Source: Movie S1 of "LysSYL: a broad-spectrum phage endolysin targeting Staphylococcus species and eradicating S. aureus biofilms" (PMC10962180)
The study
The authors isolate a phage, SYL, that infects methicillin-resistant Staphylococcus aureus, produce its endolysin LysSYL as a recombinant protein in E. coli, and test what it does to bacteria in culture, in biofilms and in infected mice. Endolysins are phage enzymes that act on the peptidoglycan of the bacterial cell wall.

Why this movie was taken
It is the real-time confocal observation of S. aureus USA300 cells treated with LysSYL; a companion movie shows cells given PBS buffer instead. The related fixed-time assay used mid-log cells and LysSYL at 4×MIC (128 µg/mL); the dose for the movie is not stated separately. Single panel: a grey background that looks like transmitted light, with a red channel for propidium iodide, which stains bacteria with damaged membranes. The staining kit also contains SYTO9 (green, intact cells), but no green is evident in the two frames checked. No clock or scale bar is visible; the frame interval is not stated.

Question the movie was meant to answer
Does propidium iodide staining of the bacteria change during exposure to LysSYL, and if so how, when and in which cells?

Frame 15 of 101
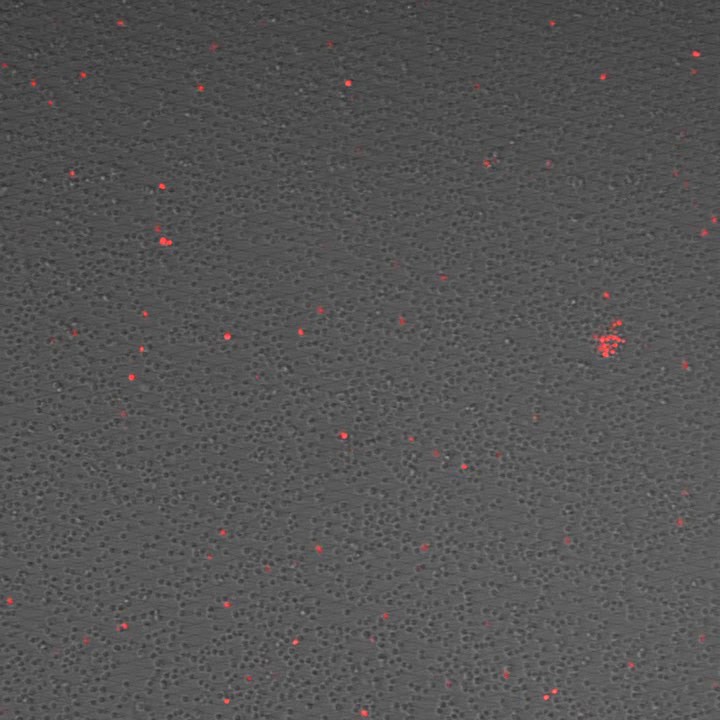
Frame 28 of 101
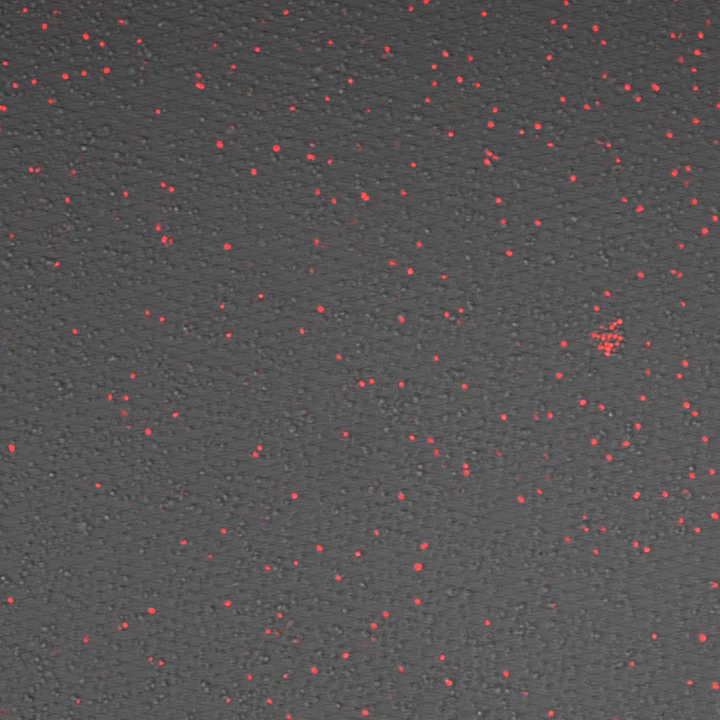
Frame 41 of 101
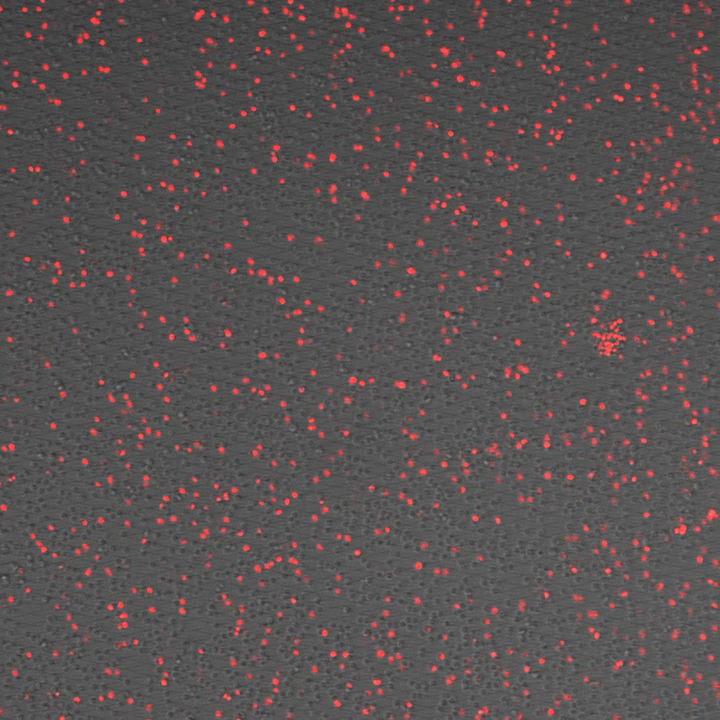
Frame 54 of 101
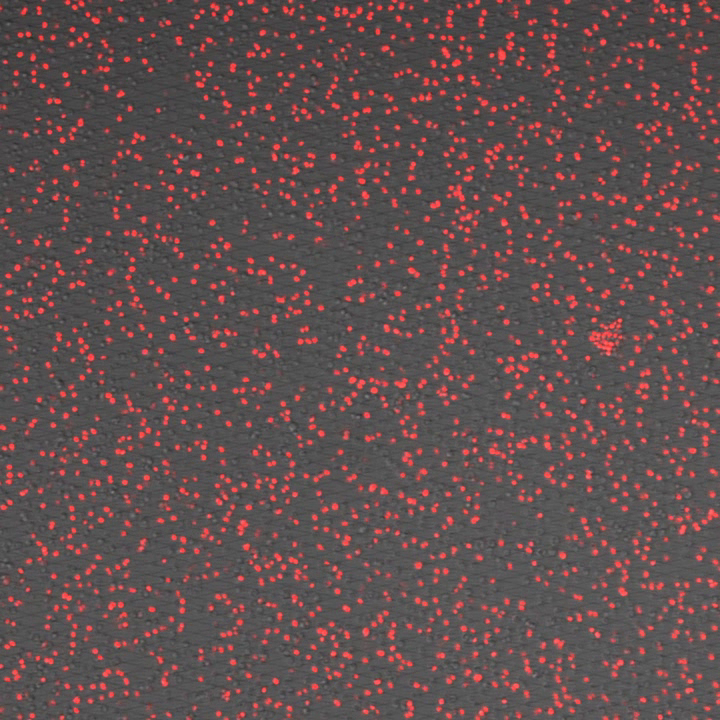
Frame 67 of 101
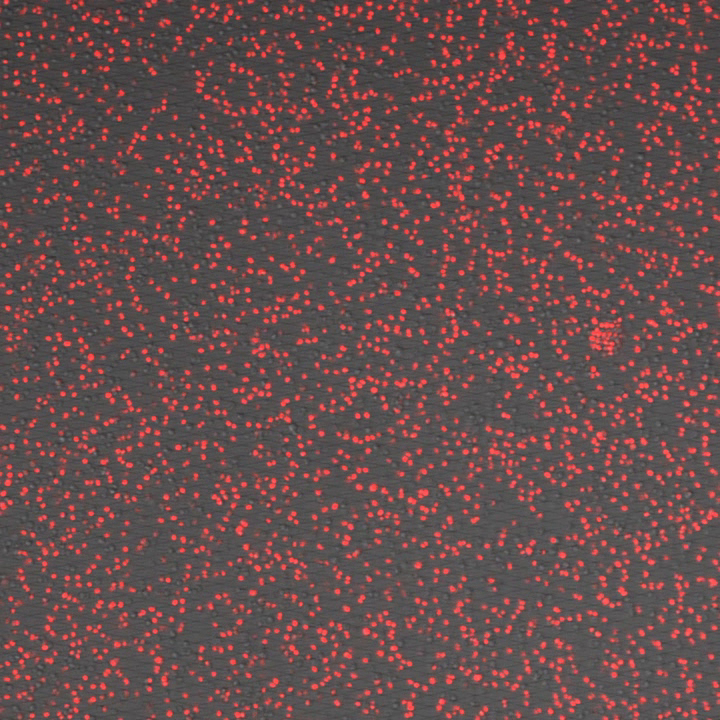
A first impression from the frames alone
Delayed, cumulative failure: the per-survivor risk climbs for most of the movie, then stops rising. Seen: the counts in the notes (about 75, 260, 900, 1,900, 2,700, 3,100 and 3,250 at frames 15, 28, 41, 54, 67, 80 and 93) rise far faster than linearly at first, while single cocci go from faint to bright within a few frames. Inference: after subtracting about 45 early positives and assuming a susceptible pool near 3,400, the chance that a surviving coccus fails per 13-frame interval rises several-fold up to about frame 67, then levels off or falls. A one-hit process at constant enzyme activity would give a constant risk from the start. A rising risk fits many wall bonds having to be cut before turgor tears the membrane. Slow arrival of enzyme, or autolysins released by dead cells, would also raise it. The late flattening suggests a more tolerant minority or enzyme running down. The shape of this distribution could tell how many effective hits a wall tolerates.

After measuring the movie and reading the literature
Staph death risk ramps up, then levels
In one movie of Staphylococcus under a phage enzyme, the chance that a still-intact cell starts taking up a death dye rose roughly 40-fold by mid-movie and then stopped climbing; whether slow enzyme arrival or accumulating wall damage caused this was not tested and cannot be told from this movie.

What cannot be tested comes first: this is one LysSYL movie with unstated dose, frame interval and time of addition, so the cause of the curve is inference.

What is seen is firm. Red cocci rise from 42 at frame 7 to 3,145 at frame 91, each switching from dark to bright in about two frames; the PBS field goes from 31 to 62. Against 3,285 cocci counted in transmitted light, 22 reddened in frames 9-15 but 504 in frames 48-54; 84.6% were red by frame 87. Risk per surviving cell climbs from about 0.001 to 0.037 per frame, a 35-42-fold rise across denominators (bootstrap 23-70), then stays near 0.035-0.04. The climb therefore stops near frame 50, earlier than the reader said. A late fall is undecidable: the late-to-mid ratio moves from 1.18 to 0.68 with the assumed population, and my transmitted-light detection recovers only two thirds to three quarters of cells. Established cells stay lit to frame 88-90, drift after frame 20 is negligible, and frames after 90 are defocused.

A one-hit process at constant activity is excluded. Local spread is too: dead neighbours at 6-14 px do not raise risk (z = 0.01, where a modest simulated effect gave above 4).

Two explanations remain. I lean, at about 50%, to enzyme exposure ramping up over the layer. The paper reports that mixed USA300 loses over half its OD within 2 min; if the movie lasts about 10 min, only about 2% of cells had failed here by then. Early failures also favour the right side, though that lead is only about five frames. Accumulating wall damage, about 32%, is not beaten by curve shape: a plain gamma loses to the ramp in 9 of 9 settings, but a multi-hit model with background and a tolerant fraction wins in 4 of 9. Cells also show a slight texture change three to six frames before dye entry, at about 2.5 standard errors, which speaks mildly for damage. The flattening needs neither a tolerant minority nor spent enzyme, since both leading explanations produce it.

The paper says only that PI rises within 10 min; Figs 3 and 4 and the supplement text add no timing per cell, and the Fig. S7B plot could not be opened. Minute-scale S. aureus lysis by a lysin on video is known (exebacase), as is bulk dye-entry kinetics. What is left is a per-cell risk curve from one field. Hits per wall cannot be read from it; a dose series with pre-mixed or perfused enzyme and a known start would decide.

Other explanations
1. Accumulated wall damage (multi-hit) under steady enzyme: about 32% as main cause. For: gamma shape 5-7 is far better than constant risk (AIC more than 1,700); gamma with background and tolerant fraction equals the ramp; before dye entry, cells with no red nearby differ in transmitted-light texture from later-failing controls by +0.07 +/- 0.03 (6 frames before, n = 601), +0.09 +/- 0.04 (3, n = 455), +0.08 +/- 0.04 (1, n = 250), but +0.02 +/- 0.03 at 15: about 2-2.5 standard errors, weak. Multi-hit hazard also saturates alone, so the plateau needs no tolerant minority. Against: fast OD fall in bulk; early right-side lead; time zero unknown, so hit number is unidentifiable.
2. Local autolysin release by dead neighbours: about 3%. z = 0.01 for dead neighbours at 6-14 px; simulated contagion of strength 0.3 gave z 4.4-6.0. Onset correlations vanish beyond 8 px; 0.15 at 5-6.5 px, and 0.68 under 5 px, probably split detections. Field-wide well-mixed release is not excluded (about 10%).
3. Tolerant minority or enzyme running down: contributes possibly; adding a tolerant fraction improves most multi-hit fits, but the late trend depends on the denominator.
4. Focus, bleaching, display or counting artefact: about 2% for the ramp; important after frame 90.
5. Slow dye penetration: not tested directly; dead cells are already bright by frames 3-8.

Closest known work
All by passages, not in full.
PMC10580946 (exebacase; opened), the nearest: video microscopy of S. aureus under a lysin, DNA stain lost within about 10 min under flow. Same organism, process and time scale; no per-cell risk curve in the passages read. What is left as new is the shape of the per-survivor risk and the independence of neighbours.
PMC3565739 (opened): theory and TEM for a critical 15-24 nm wall hole; a threshold idea, no failure-time distribution found.
PMC8575126 (opened): real-time SYTOX Green dye entry under endolysins, bulk not single-cell.
PMC8144678 (opened): multidomain lysin, bulk lysis.
PMC10714810 (opened): time-lapse of a Gram-negative lysin.
PMC5007472 (not opened; search result): single-cell PI time-lapse in another organism.
Mitchell, Nelson and Weitz 2010 on quantifying enzymatic lysis is cited by two of these but was not found, so prior modelling may be closer than I could check.

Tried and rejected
Constant one-hit risk: AIC over 1,700 worse than every alternative. Fixed delay plus constant risk: 129-352 AIC worse than gamma. Local contagion: rejected with a powered test (an earlier 12 px version gave z = 0.50). Density effect on onset: r = 0.03. Bleaching, focus, repeats and drift as cause of the ramp. My own first conclusion that the ramp model beats all multi-hit models did not survive a fuller multi-hit model. Cumulative peak list of 4,010 dropped (split or moved cells). PBS per-cell onset times dropped (drift). Gamma shape as 'hits' rejected as unidentifiable (5.1-7.2).

